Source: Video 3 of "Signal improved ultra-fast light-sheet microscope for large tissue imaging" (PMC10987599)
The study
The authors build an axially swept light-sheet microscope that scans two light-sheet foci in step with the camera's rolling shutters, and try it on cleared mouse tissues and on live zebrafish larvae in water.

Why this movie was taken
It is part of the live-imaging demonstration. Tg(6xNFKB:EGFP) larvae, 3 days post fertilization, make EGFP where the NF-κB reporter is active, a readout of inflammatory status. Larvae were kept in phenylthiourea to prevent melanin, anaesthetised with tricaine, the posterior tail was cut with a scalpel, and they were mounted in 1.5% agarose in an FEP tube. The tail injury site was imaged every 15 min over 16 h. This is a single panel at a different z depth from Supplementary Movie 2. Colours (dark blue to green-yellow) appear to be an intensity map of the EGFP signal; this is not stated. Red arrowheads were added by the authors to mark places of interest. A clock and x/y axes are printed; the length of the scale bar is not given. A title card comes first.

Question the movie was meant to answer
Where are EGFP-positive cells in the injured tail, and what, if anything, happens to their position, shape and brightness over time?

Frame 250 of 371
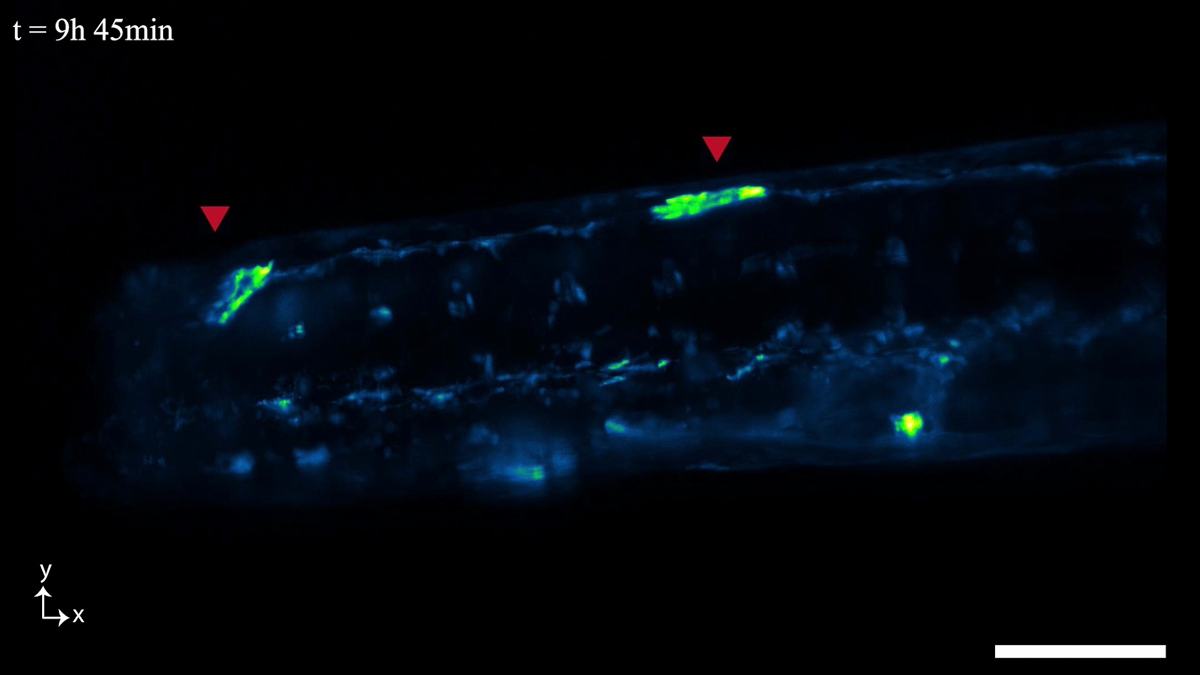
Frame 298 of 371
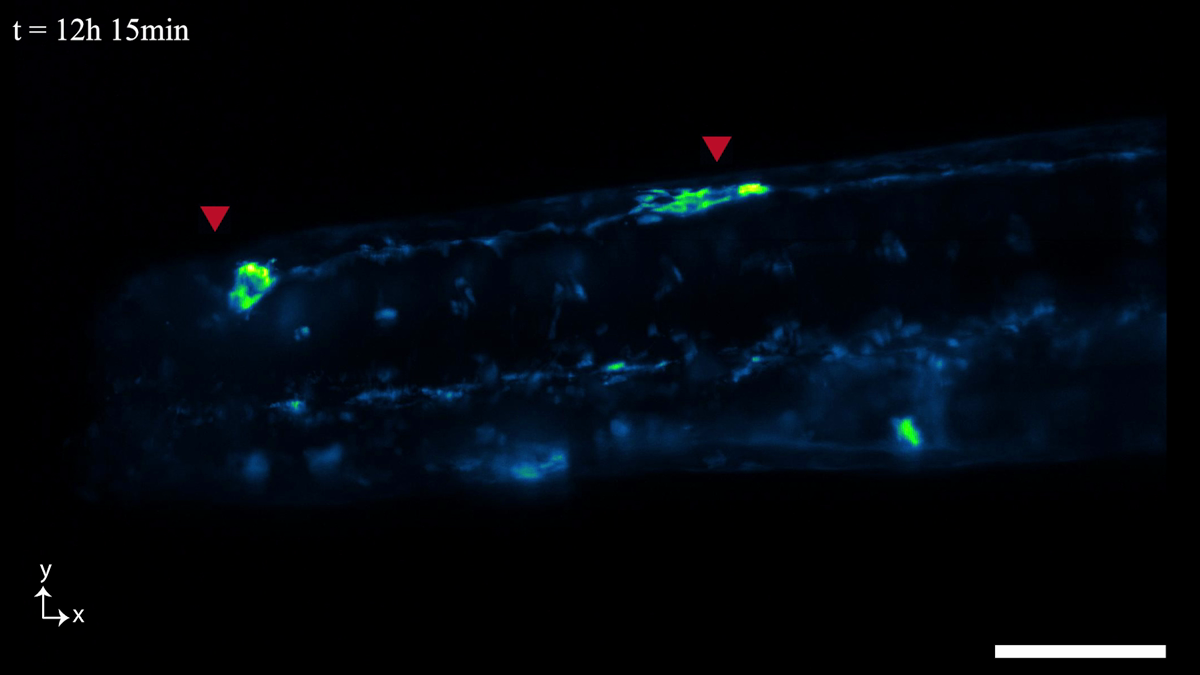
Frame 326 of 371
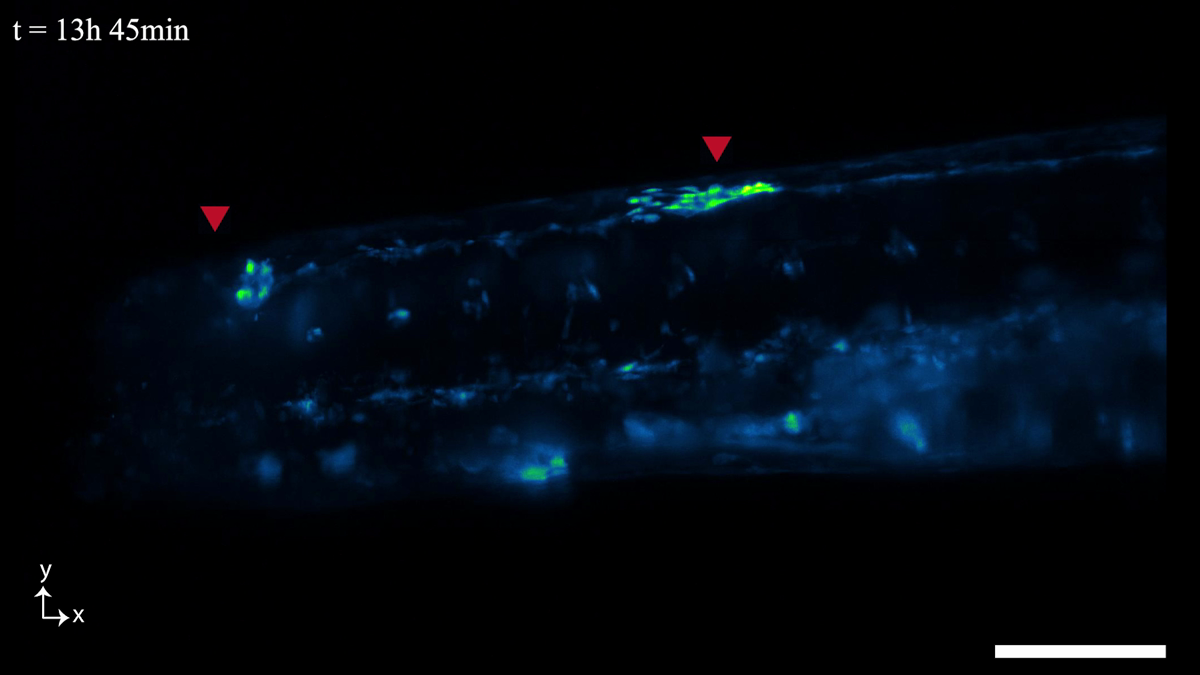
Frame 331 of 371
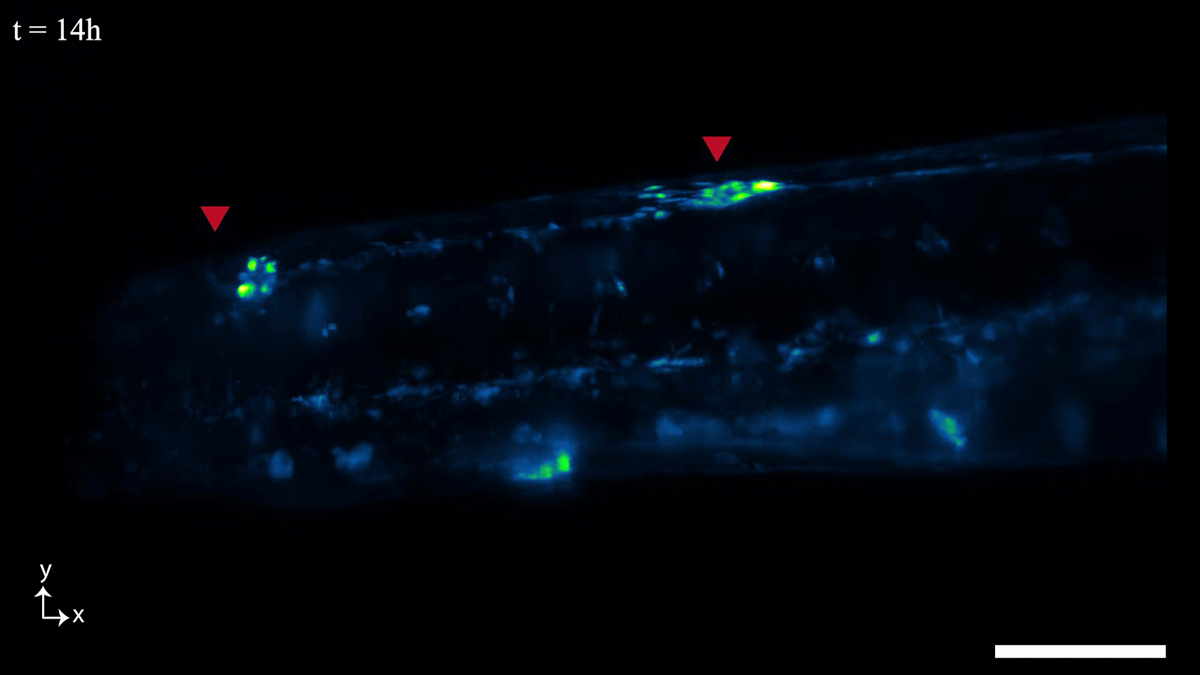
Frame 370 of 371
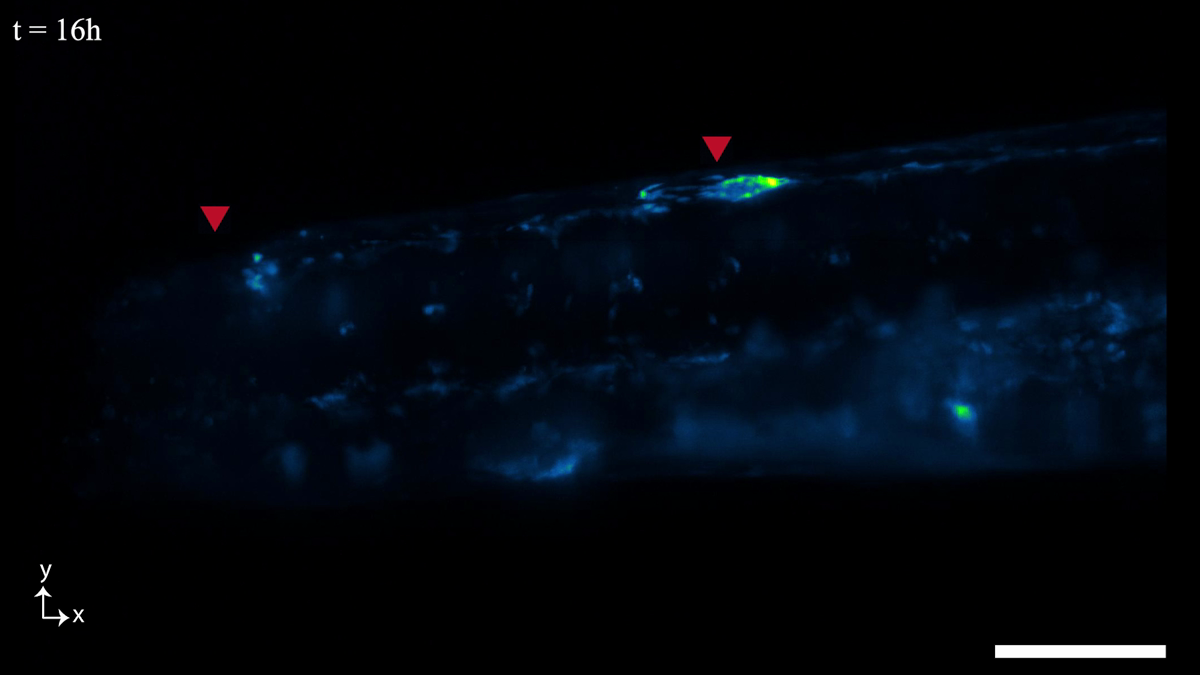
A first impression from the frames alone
A compact positive cluster frays on its wound-facing side, then splits into a compact oval and a trailing remnant. Seen: a single tapered hind end opens into parallel streaks by 9h45, becomes a mesh by 11h to 13h45, and at 14h to 16h a compact compartmented oval remains while finer positive elements stay behind on the tailward side. The fraying is one-sided, toward the cut, and for a time both ends extend although the tail is not stretching. Established: lateral-line support and interneuromast cells can contribute to regeneration after injury or tail amputation. Inference: cells may be leaving the cluster along the strand toward the wound, a possible early regenerative response. Passive shear from sliding deeper tissue, or protrusions of fewer cells, could look similar, and the partial headward bunching at 14h favours some mechanical contribution.

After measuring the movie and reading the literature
Sense organ stretches and frays as tail slides
In one cut zebrafish tail held in gel, a small glowing cluster, probably a lateral-line sense organ, doubles in length, frays toward the wound and leaves a few pieces behind; sliding of the tail explains most of the stretching and the sudden re-rounding, but not all of the drift of the loose pieces toward the wound.

Limits first: one body in one cut larva, no membrane, death or cupula marker, no visible gel reference and no matched uncut control. What follows separates what is seen from cause.

The change is real. A compact EGFP body on the lateral-line strand, probably a neuromast, grows from 35 to 75 µm long by 10 h, opens into streaks and a mesh at its wound-facing end, and at 14 h becomes a compact oval with positive pieces behind it. Movie 2, the same animal, shows the same sequence in XZ. The signal dims to about 0.3, which reveals internal structure but cannot separate objects.

Are cells walking to the wound? Tracking shows that the tail itself slides: about 48 px tailward from 1 to 4 h, 33 more from 6 to 11.5 h, then back. In 14 of 15 one-hour windows the body's head end moves less than the tissue. From 6 to 9.75 h tissue moves -26 px, the tail end -30 and the head end -1, so the lengthening roughly equals the slide. In one 15-min step ending at 14 h, tissue jumps 30 px headward; the main body's tail end goes 62 px headward, while the head blob moves 5 and the lower fragment 12. Three of five bright bodies clearly lag in that step, two do not. I conclude that relative sliding is the main cause of the stretch and of the sudden oval (about 65%). What holds the cells back, perhaps agarose on the cupula, is untested, and most surface texture moves with the tissue.

Several results go against a purely passive reading. From 11 to 13 h the tail fragments move 11 px tailward while tissue moves 13 px headward. From 9.75 to 11.5 h the tail end exceeds the tissue by 11-14 px, and timepoint-level correlations are weak. The terminal body moves about 29 px headward from 3 to 6 h without the tissue, then holds still in 4 of 4 windows from 11 to 15 h. Active movement of a few cells, or breakdown in a failing specimen, may therefore contribute.

In one uncut larva, 0 of 4 resolved clusters frayed in 15 h, but that fish hardly slid, so it cannot separate wounding from mechanics.

The paper marks and pictures this change as migration or changed morphology, without fraying or slip. The nearest precedent is wave-induced displacement of neuromasts; larval caudal regrowth by interneuromast cells starts at 30-48 h. The main use is a caution: apparent migration in mounted, cut tails needs tissue-frame tracking.

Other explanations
A. Cells leaving along the strand toward the wound: about 17% as main cause, about 35% as a contributor. For: wound-side fraying; fragments go 11 px (6.5 µm) tailward from 11 to 13 h against the tissue; 11-14 px excess from 9.75 to 11.5 h. Against: the stretch to 9.75 h and the 14 h change match tissue motion; after 14 h the remnant does not advance steadily in the image frame (651, 655, 648 px at 14, 15, 16 h), though tissue goes +15 px and so leaves it further tailward in the tissue frame; published larval interneuromast cells (INCs) accumulate from 30 hpi and migrate caudally from 48 hpi.

B. Breakdown or cell loss in a declining specimen: about 12% as main cause, likely a contributor. For: body signal to 0.29; the terminal body turns from ring to separate dots by 13-16 h; ventral tissue becomes diffuse. Against: fragments stay elongated and the oval re-forms neatly. No death marker.

C. Display, focus or dimming only: about 3%. Discrete objects separate in XY and XZ.

D. Protrusions and not whole cells: not excluded, most of all before about 11 h; no membrane label.

E. Active contraction of the organ at 14 h: about 3%. Against: it coincides with the only field-wide jump. It cannot be excluded with 15-min sampling.

The uncut control cannot decide between A and shear: it has neither wound nor large sliding (4-7 px drift in x, about 2.3 µm/px estimated).

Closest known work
Nearest: PMC8555980 (opened by search terms). Strong water waves physically displace posterior lateral-line neuromasts; hair cells shift to one side, supporting cells are displaced and elongated, caudal organs are more vulnerable, and mechanotransduction is not needed. Same: one-sided mechanical distortion of whole superficial neuromasts. Different: free-swimming 7-day larvae and a 2 h wave stimulus. Left as new: a time-lapse in one gel-mounted cut tail, where a body lengthens as tissue slides, fragments separate on the wound side, and the main body rounds up during a single slip.

PMC4823859 (opened): after L3-L8 removal at 3 dpf, INCs accumulate from 30 hpi and migrate caudally from 48 hpi; neighbouring neuromasts did not change in cell number. It cites amphibian mantle cells detaching after tail amputation and adult zebrafish regrowth after fin cut. Same: caudal lateral-line loss. Different: source cells, timing, no fraying.

PMC3527495 (opened): tissue contraction and mesenchymal migration to a fin-fold cut, with image registration to remove non-specific motion; no lateral line in the passages returned.

PMC10377570 (opened): NF-kB reporter on casper; no match for neuromast or lateral line.

PMC9285731 (not opened, abstract opening only): INC quiescence after neuromast ablation.

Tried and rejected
Automatic XZ extent: picked up neighbours. Threshold 45: merges with the strand. Threshold 75, and the threshold-60 tail end after 14 h, fail from dimming (the +57 and +20 px tail steps in the last two windows of a check are this failure). Skin tracking: one row and one window gave about -5 to 0 at the slip, but matches are weak or overlap the fixed arrowhead, while most surface rows moved with the tissue. Cut edge by brightness follows dimming. Mid-body matching across the jump failed (r 0.47). The simple idea that all bodies are pinned: rejected, because two small ventral bodies did not clearly lag and the terminal body moved headward from 3 to 6 h. The idea that fragments only stay still: rejected for 11 to 13 h.

